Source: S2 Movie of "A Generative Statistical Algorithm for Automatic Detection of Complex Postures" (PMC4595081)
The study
The authors develop software that estimates the posture of the nematode C. elegans from single image frames, including postures where the body touches or overlaps itself, and apply it to wild-type animals and mutants previously reported to coil.

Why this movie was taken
It is an example of the software's output on an egl-30(gf) mutant (gain of function in a Gq alpha subunit). In these assays one mid-to-late L4 larva was sealed in an "artificial dirt" chamber with liquid bacterial food and imaged at 10 frames per second, 4.2x magnification. Single panel; the coloured marks are drawn by the software. The key, given for the companion S1 Movie and apparently the same here: blue circle, head; magenta circle, tail; green line, body midline; red lines, body edges. The chamber is given there as 0.95 mm x 4 mm. No clock or scale bar is visible in the supplied frames; playback speed is not stated and many frames are duplicates.

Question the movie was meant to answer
What postures and movements does the animal show over time, and how do the drawn head, tail, midline and edges compare with the visible body in each frame?

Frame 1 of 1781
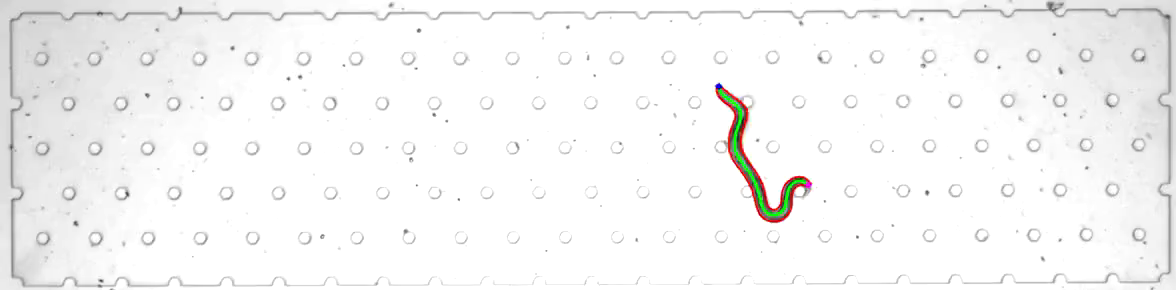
The system is one *C. elegans* L4 larva, whose nervous system and body-wall muscle shape its body against an elastic, pressurised cuticle. Dorsal and ventral muscles normally contract in alternation: cholinergic motor neurons excite one side while GABA neurons relax the other, and the resulting bends travel along the body to produce thrust, here against fluid and microfabricated posts. From other work, EGL-30 (Gq) acts through phospholipase Cβ, diacylglycerol and UNC-13, and through a parallel Rho pathway, to promote acetylcholine release (PMC3280986, PMC6150489). Gain of function therefore tends to make worms hyperactive, with exaggerated bends. The movie probes whether that excess drive produces coils, and whether software can recover the posture when the body touches itself.

At this moment the worm is extended and does not touch itself. Its anterior half carries shallow alternating bends, whereas the posterior makes a deep U followed by an opposite hook at the tail beside a post, so contraction is probably strongly one-sided within each of those bends. The drawn edges enclose the dark trunk closely and the midline runs along its centre, but the outline stops short of the tail tip, which curls on around the post. The head and tail labels sit at opposite ends, but this frame alone cannot confirm their identity, the direction of travel or which side is ventral.

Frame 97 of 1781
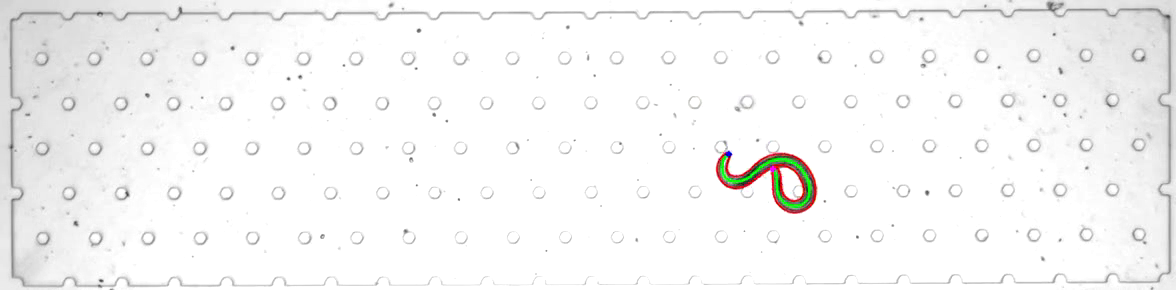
The larva is moving tail-first and coils its posterior around a post. The labelled head withdraws while more of the body enters the bend at the tail, so bending spreads from tail toward head, as in a reversal. In other work, AVA and related interneurons drive reversals through cholinergic A-type motor neurons, which can themselves generate the backward rhythm (PMC5780044); excess Gq signalling would probably exaggerate that output. The ventral side is not identifiable, and the post may help guide the curl.

The curl closes into a tight ring, with the tail against the body, and then opens into a larger loop still touching midbody. This relaxation argues against fixed contracture. Meanwhile, the head bends to one side and later the other, so anterior muscles still alternate.

The software traces the current contact posture plausibly, but during coiling its tail mark stops well short of the dark curled tail.

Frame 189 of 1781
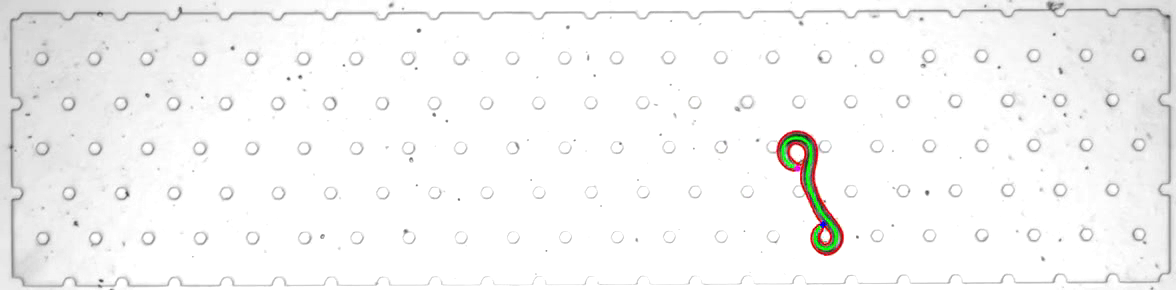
The larva releases the posterior loop, bends into an omega-like C that brings the head close to the curled tail, then straightens into a shallow S before bending tightly at both ends. This cycling means the muscles can relax and change sides even when bends become extreme. Probably, strong cholinergic drive produces the deep bends while inhibition and proprioceptive feedback still coordinate them; a Gq effect cannot be isolated without a wild-type comparison.

The bends hold nearly still along the body during the C, then travel from tail to head again as the labelled head withdraws and the tail hooks around a post, so backward movement resumes. In the last moments the head and tail labels exchange ends while the body keeps the same two-looped posture. This is a label swap and not a fast reorientation: the end now labelled head encircles the post the tail had just been curling around.

The midline follows both loops well, but the tail mark repeatedly omits the pale, tapering tip, even in open postures. Good body fitting therefore does not guarantee correct end identity.

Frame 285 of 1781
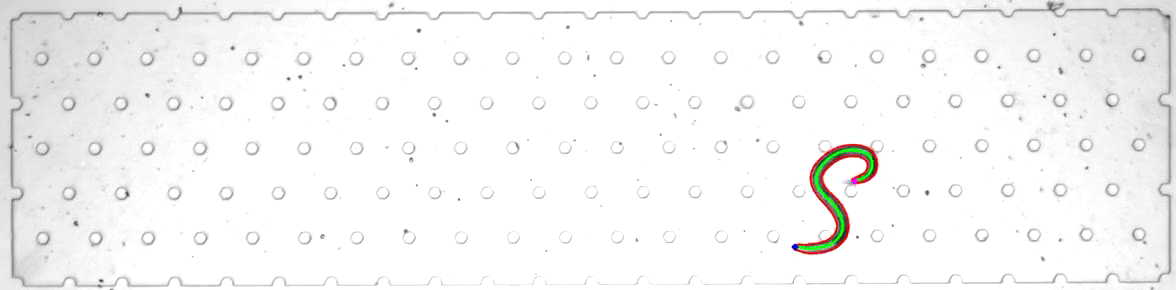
The larva completes an omega turn, reversing its heading by folding its head back along its body. A pale, tapering tip now marks the true tail at the end labelled head in the last frame, which confirms the label swap there. The posterior coil relaxes first, while the head loop stays tight. The loop then lengthens into a hairpin as the head slides along the body, crosses near the tail and emerges beyond it. The body follows into an open S with the tail trailing, so forward travel has probably resumed.

After backward movement, this resembles the reversal-omega sequence in wild-type worms, where head motor neurons such as SMD and RIV are implicated in a deep, usually ventral bend (PMC3614513). Gq gain of function may exaggerate this bend, but the coordinated exit argues against coiling as a trapped state.

The labels recover almost at once and stay correct, and the midline follows the hairpin and crossing plausibly, although the pale tail tip is still cut off.

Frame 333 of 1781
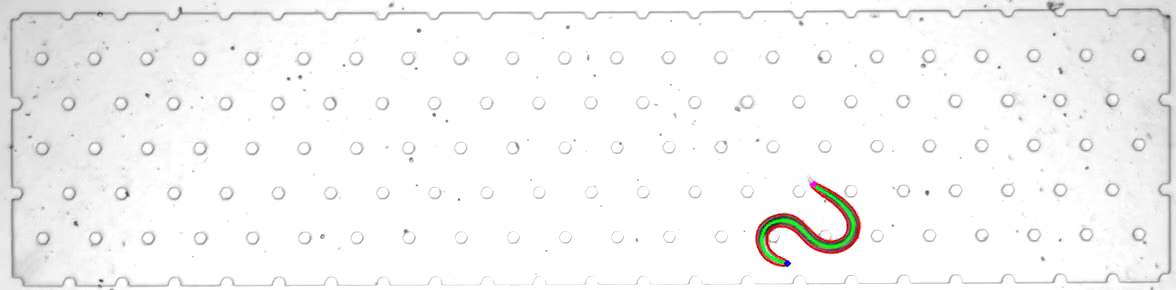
The larva is now clearly crawling forward, confirming the resumption inferred after the omega turn. Its head first curls around a post, then swings to the opposite side and hooks around another, while the trailing tail uncoils and is drawn along. The central bend stays nearly fixed beside the posts as the body slides through it, so relative to the worm that bend passes from the anterior toward the posterior. Thrust is therefore produced with little slip, with the posts possibly adding support.

In other work, AVB interneurons and cholinergic B-type motor neurons drive this direction, and local stretch feedback helps each segment follow the one ahead. Excess Gq signalling may deepen the bends, but here they still alternate and propagate rather than merge into a coil.

The end labels remain consistent with the tapering tail and forward travel. The midline and edges follow the dark trunk, but the pale tail tip is still omitted, and the head mark briefly falls short during the first curl.

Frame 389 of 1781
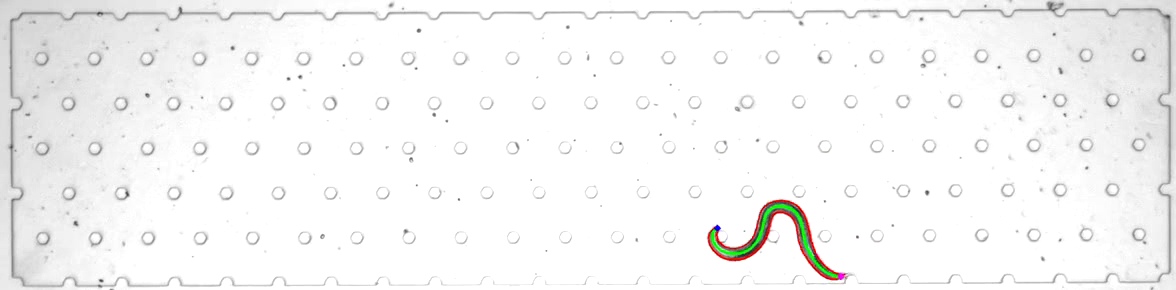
The larva keeps crawling forward and steers along the chamber wall. Its head unhooks from the post, extends to the wall, then swings away and advances without reversing. Nose touch can trigger reversals through sensory neurons such as ASH, so contact here was probably gentle or overridden by forward drive; an ordinary head swing could also explain the turn.

The midbody crest stays almost fixed in space while the trunk passes through it, shifting from the anterior to about midbody, and the tail is drawn along behind. The anterior first lengthens into broad, shallow bends, then the head curls tightly around another post as the crest deepens. Bend depth is thus adjustable in this mutant, probably by head motor circuits, feedback and post contact together, rather than held high by constant Gq drive.

End labels stay consistent with forward travel and the fit is close, but the tail mark still omits the pale tip where it is visible.

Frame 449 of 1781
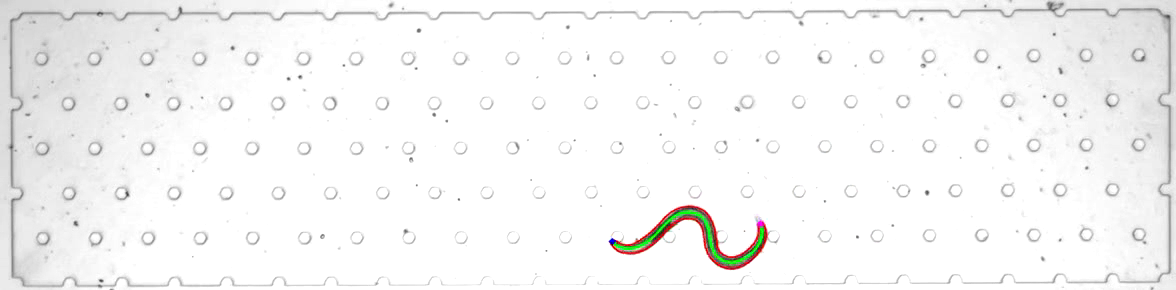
The larva keeps crawling forward in open waves, moving its head by roughly half a body length without a visible reversal. Its head unhooks from the post, swings over and down around the next one, then dips toward the wall and lifts away. Each head bend stays almost fixed in space while the trunk threads through it, so each is handed back toward the tail.

As the earlier crest reaches the posterior it tightens into a hook with the tail swung in beneath it, nearly closing a loop but leaving a gap. The tail is then drawn back out around that curve, so the hook was a deep travelling bend, not a coil. A weaker inward swing follows in the next posterior bend. Excess Gq-driven acetylcholine release may deepen these bends, but posts or body mechanics could too; the timely release suggests that opposing muscle relaxation, probably GABA-assisted, still works.

End labels and midline remain consistent through the near-loop, although the pale tail tip is still omitted.

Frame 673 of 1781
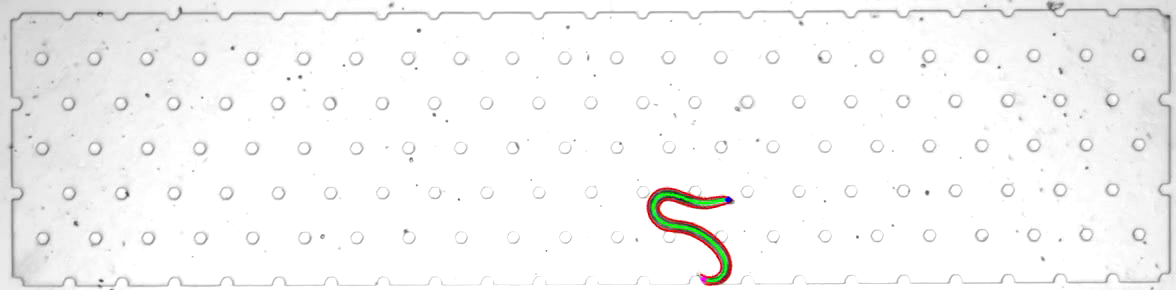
The larva stops its forward run, backs up, and then turns onto a nearly opposite heading. At first the trailing tail makes another deep but open hook while the head curls along the wall. The larva then pauses there, its bends and body almost motionless while the tail swings back out, before the head lifts and extends ahead. Bends now pass from tail to head: the anterior folds into a deep hook, then unfolds until the trunk is nearly straight with the tail curled. The head then withdraws as the posterior winds into a closed ring touching the trunk, so bending again builds at the tail during backward movement. This ring closes in a gap between posts, which weakens the idea that wrapping a post is needed, although nearby posts or the wall may still press on it.

While the ring enlarges, the head bends to the opposite side and folds back until it nearly meets the trunk. It then advances through that nearly fixed bend as the ring opens, so forward travel has probably resumed. Both clear reversals now include a posterior coil, hinting that excess Gq output exaggerates A-type motor-neuron bending at the leading tail, yet anterior muscles remain independently controlled.

The end labels stay consistent through self-contact, but the pale tail tip is cut off whenever it is visible.

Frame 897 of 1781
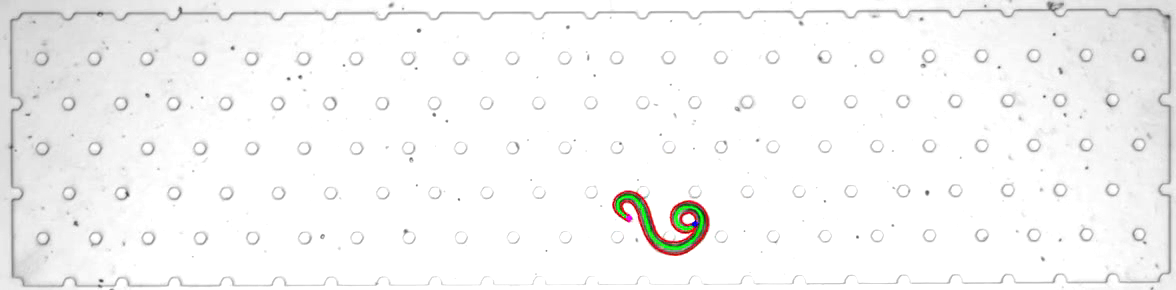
The larva ends its brief forward turn and begins a long, interrupted reversal, so the run that seemed to resume has not lasted. The trunk first feeds through the head bend until the head folds onto midbody. The tail then curls in and closes a ring against the trunk; that bend lengthens into a hairpin and passes headward as the tail leads beyond the trunk and hooks the opposite way around a post. The head meets the back of this hook, then the anterior unbends into the most extended posture here while the tail holds on. Bends again travel from tail to head and bunch until neighbouring segments touch. Finally the head re-extends, the tail re-forms a ring beside the post, and the head sweeps across to the trunk and curls into its own tight ring as the tail ring opens.

Posterior rings thus form during or around backward waves, on alternating sides, while head contacts come as the anterior folds into deep bends. Broadly raised acetylcholine release probably deepens bends in several circuits, including head and A-type motor output, though posts and frequent turning could contribute. Repeated release still argues for working relaxation.

The midline handles self-contact plausibly, but around the post the outline drops a substantial dark stretch of tail, not just the pale tip. The tapering tip is seen repeatedly and supports the labels.

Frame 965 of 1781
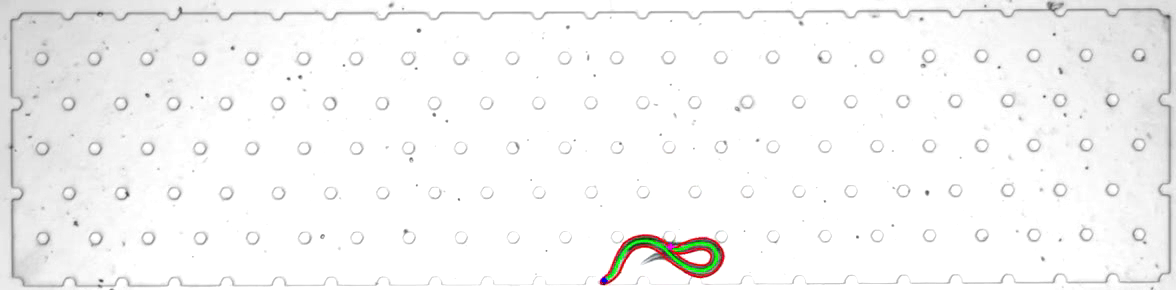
The larva escapes its head coil by crawling forward out of it, completing another omega-like turn. The ring opens into a hairpin as the head slides along the trunk toward the unhooking tail. There the head curls back on itself beside the trunk, then swings out past the tail to the chamber wall. The loop stays at roughly the same place along the chamber while the body threads through it, so relative to the worm the bend moves from head toward midbody; its shift toward the wall shows some slip. B-type motor drive with local stretch feedback probably carries the bend back while head muscles relax. Excess Gq output may deepen such turns, yet their exit remains coordinated.

The pale tail tip confirms the head and tail labels in the last note. They swap briefly while the ring is closed, then recover and stay at the correct ends. When the body crosses itself at the end, the tapering tail projects well beyond the tail mark and the midline takes the wrong branch at the crossing: a plausible smooth curve need not follow the true body order.

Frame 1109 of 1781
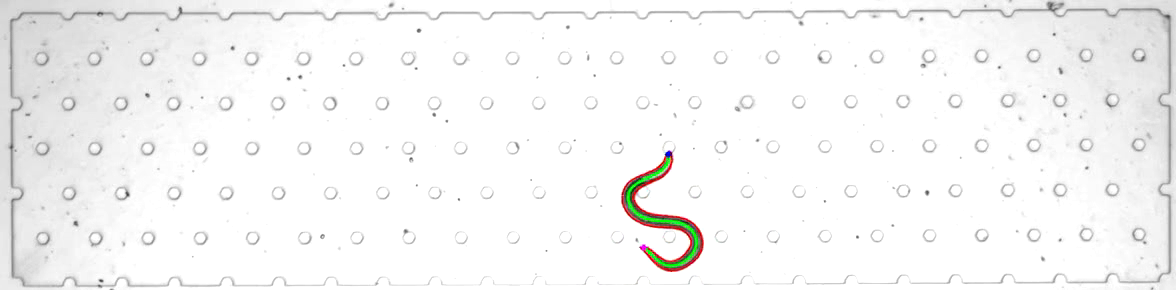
The larva leaves the wall and crawls toward the chamber interior through two successive deep head bends on opposite sides. It first advances along the wall, with the pale tail confirming the head label. The head then folds back onto the trunk with no sustained reversal visible beforehand; the slight rearward shift could be slip. As the head moves on through this loop, the anterior curls the other way into a closed ring, then unfolds. The next trunk bend stays nearly fixed while body passes through it, and the following tail swings in until it touches the anterior trunk before trailing away, so forward propagation has resumed.

Contact on both sides argues against a one-sided muscle defect. Excess Gq drive probably amplifies alternating head-motor output, with normal steering near the wall a possible contributor.

Once the crossing at the wall opens, the midline again follows the true body order, and it traces both later loops well. A blunt pale end extends past the head mark during the exit, so omission is not confined to the tail and paleness alone cannot identify it; the tapering of the opposite end does.

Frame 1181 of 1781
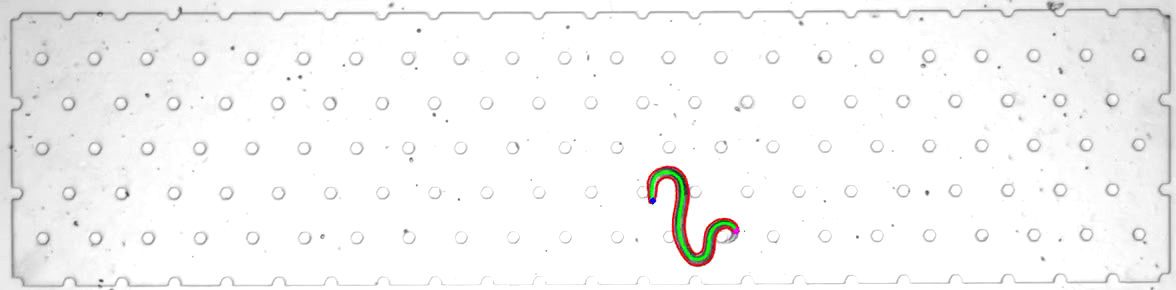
The larva finishes its forward run and, after a pause, reverses. Its head first probes ahead as the anterior straightens, so head muscles can hold shallow curvature despite excess Gq drive, and the body bends stand almost still. The head then swings across, folds down and withdraws through the anterior arch, while the tail pushes out and hooks around a post. The posterior trough stays almost fixed as body feeds through it, moving from near the tail toward midbody. This tail-to-head wave fits A-type motor drive; no obvious new contact precedes it, so the switch may be spontaneous.

Early on, the tail curls sharply enough to bring its pale tip back near or against the trunk, but this opens quickly and no sustained ring forms. The leading tail nevertheless bends much more sharply than it does in forward runs, as in the earlier reversals. Reversal therefore seems to deepen posterior bending each time without always closing a lasting coil.

The tapering pale tip again confirms the labels. The midline follows these open bends well, but the outline omits much of the tail curled around the post.

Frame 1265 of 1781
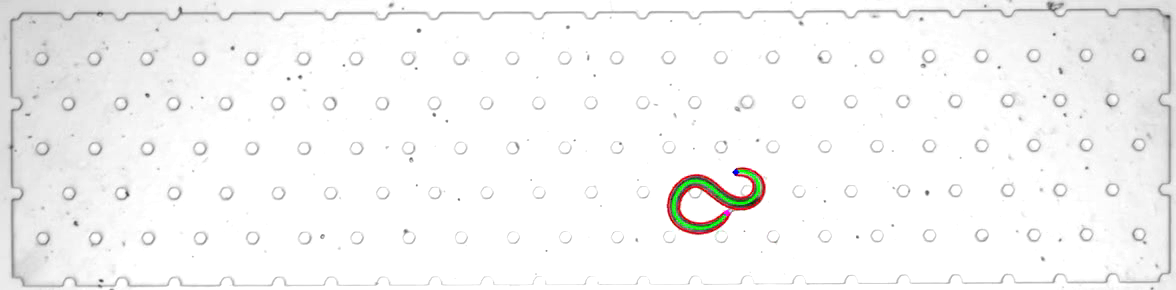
The larva ends its reversal with an omega turn, then resumes forward travel on a nearly opposite heading. The head first withdraws through the old arch and straightens while the tail hook opens and pushes backward, again without a sustained posterior coil. The head then curls around a post until it meets the trunk, as the tail reaches its farthest point. In other work, falling AVA/A-type output and activation of turning motor neurons such as RIV and SMD help produce this switch. Excess Gq signalling may deepen the bend, and the post may guide it.

The ring opens into a hairpin, whose bend stays nearly fixed as body threads through it; the head then bends the opposite way. The following tail swings inward until its pale tip meets or nearly meets the trunk, so posterior contact can also arise from a travelling bend.

The labels stay consistent, but both ends are sometimes cut short, and omitting the tail tip hides this latest apparent contact.

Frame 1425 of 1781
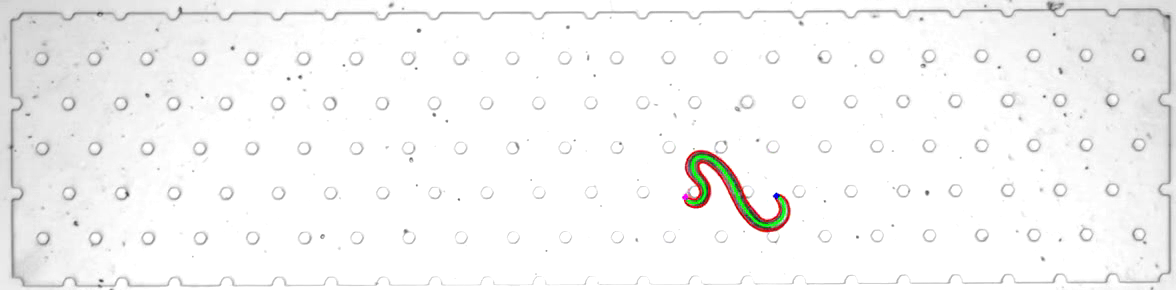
The larva abandons a deep forward turn and backs up, so the forward run noted last time was brief. At first the trunk feeds on through the head bend: the head meets the trunk, then winds into a tight ring. The ring opens into a hairpin with head beside tail, but instead of sliding past the tail as in earlier omega turns, the head draws back slightly and the anterior unfolds away from it.

The extended head then withdraws and hooks. More body passes the posterior crest as the leading tail first curls inward, its pale tip reaching or nearly reaching the trunk, then bends oppositely around a post. Command circuits probably switched from B-type to A-type motor output; excess Gq drive may deepen both end bends, but the rapid unwinding again argues against fixed contraction.

The labels exchange briefly while the head ring is closed and otherwise stay consistent, but the pale tip is repeatedly omitted, and the hairpin outline cuts inside the trunk's outer edge.

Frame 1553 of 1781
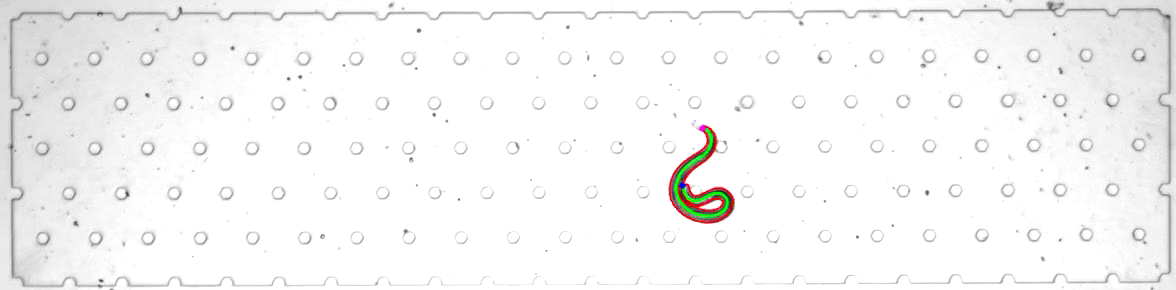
The larva completes another reversal and ends it by folding into an omega-like turn. Its tail leads around a post until it closes a ring against the trunk, with the anterior also touching that loop. The ring then opens into a broad U at midbody as the head withdraws, so the bend has passed from tail toward head, consistent with A-type motor drive. The tail next closes a second ring, on the opposite side and between posts.

These successive rings strengthen the link between reversal and posterior coiling. Their alternation suggests excess Gq drive deepens the wave without abolishing opposing relaxation.

As the second ring forms, the head swings in to meet the trunk, briefly closing a figure-eight. It then curls tightly to the same side as the midbody U and slides against the trunk as a hairpin while the tail ring opens. Turning motor neurons probably add to that existing bend, but forward travel is not yet established.

The labels swap briefly as the first ring closes, then the tapering tip confirms their recovery. The midline follows the contacts plausibly, but the pale tip is omitted whenever visible.

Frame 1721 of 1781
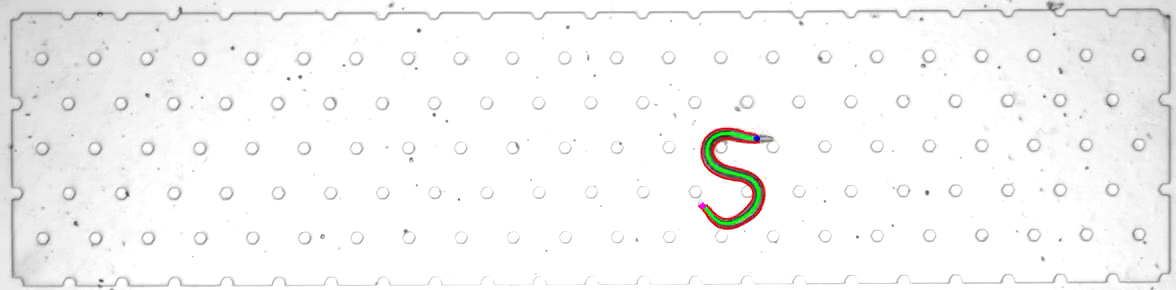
The larva completes the omega-like turn and establishes the forward travel left open in the last note. Its head advances along the trunk and over a post as the tail follows, handing the omega bend back to the posterior. It then curls the opposite way into a closed ring around the post. While this ring holds, the tail swings out to the chamber wall with little clear advance. The ring then opens, its bend passes backward, and the head extends into alternating S-bends that stay nearly fixed as the trunk feeds through.

This orderly recovery suggests B-type motor drive and stretch feedback regain control after a turn probably deepened by excess Gq-driven acetylcholine release, though the post may also have guided the ring. Coils on successive opposite sides again argue against a one-sided defect.

The tapering tip confirms the labels, but the outline drops a long stretch of tail lying beside the trunk, and later the head's blunt pale end.

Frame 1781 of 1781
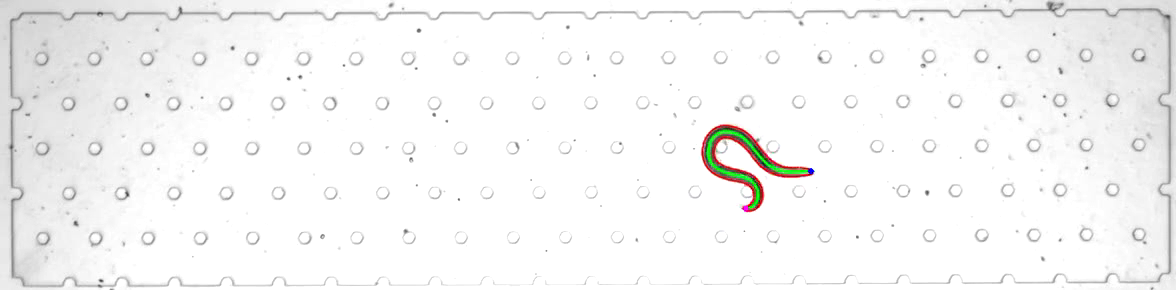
The larva first keeps crawling forward, then its run appears to stall as the movie ends. The bend around the post stays nearly fixed while trunk feeds through it, the anterior beyond it lengthens and the tail is drawn in, supporting continued B-type drive. The head meanwhile bends one way and then the other into a deep, open hook.

The hook then unfolds into a long, shallow extension with little further trunk feeding through the post bend, as the tail curls back around a neighbouring post. This could be the start of another reversal or just a posterior swing; the head does not clearly withdraw.

No self-contact forms, so excess Gq drive, if it deepens these bends, does so without locking them. Across the movie, coils are transient phases of otherwise coordinated waves and turns, though this needs a wild-type comparison. Labels stay consistent and the trunk fits closely, but the pale tail tip is still omitted in most views.

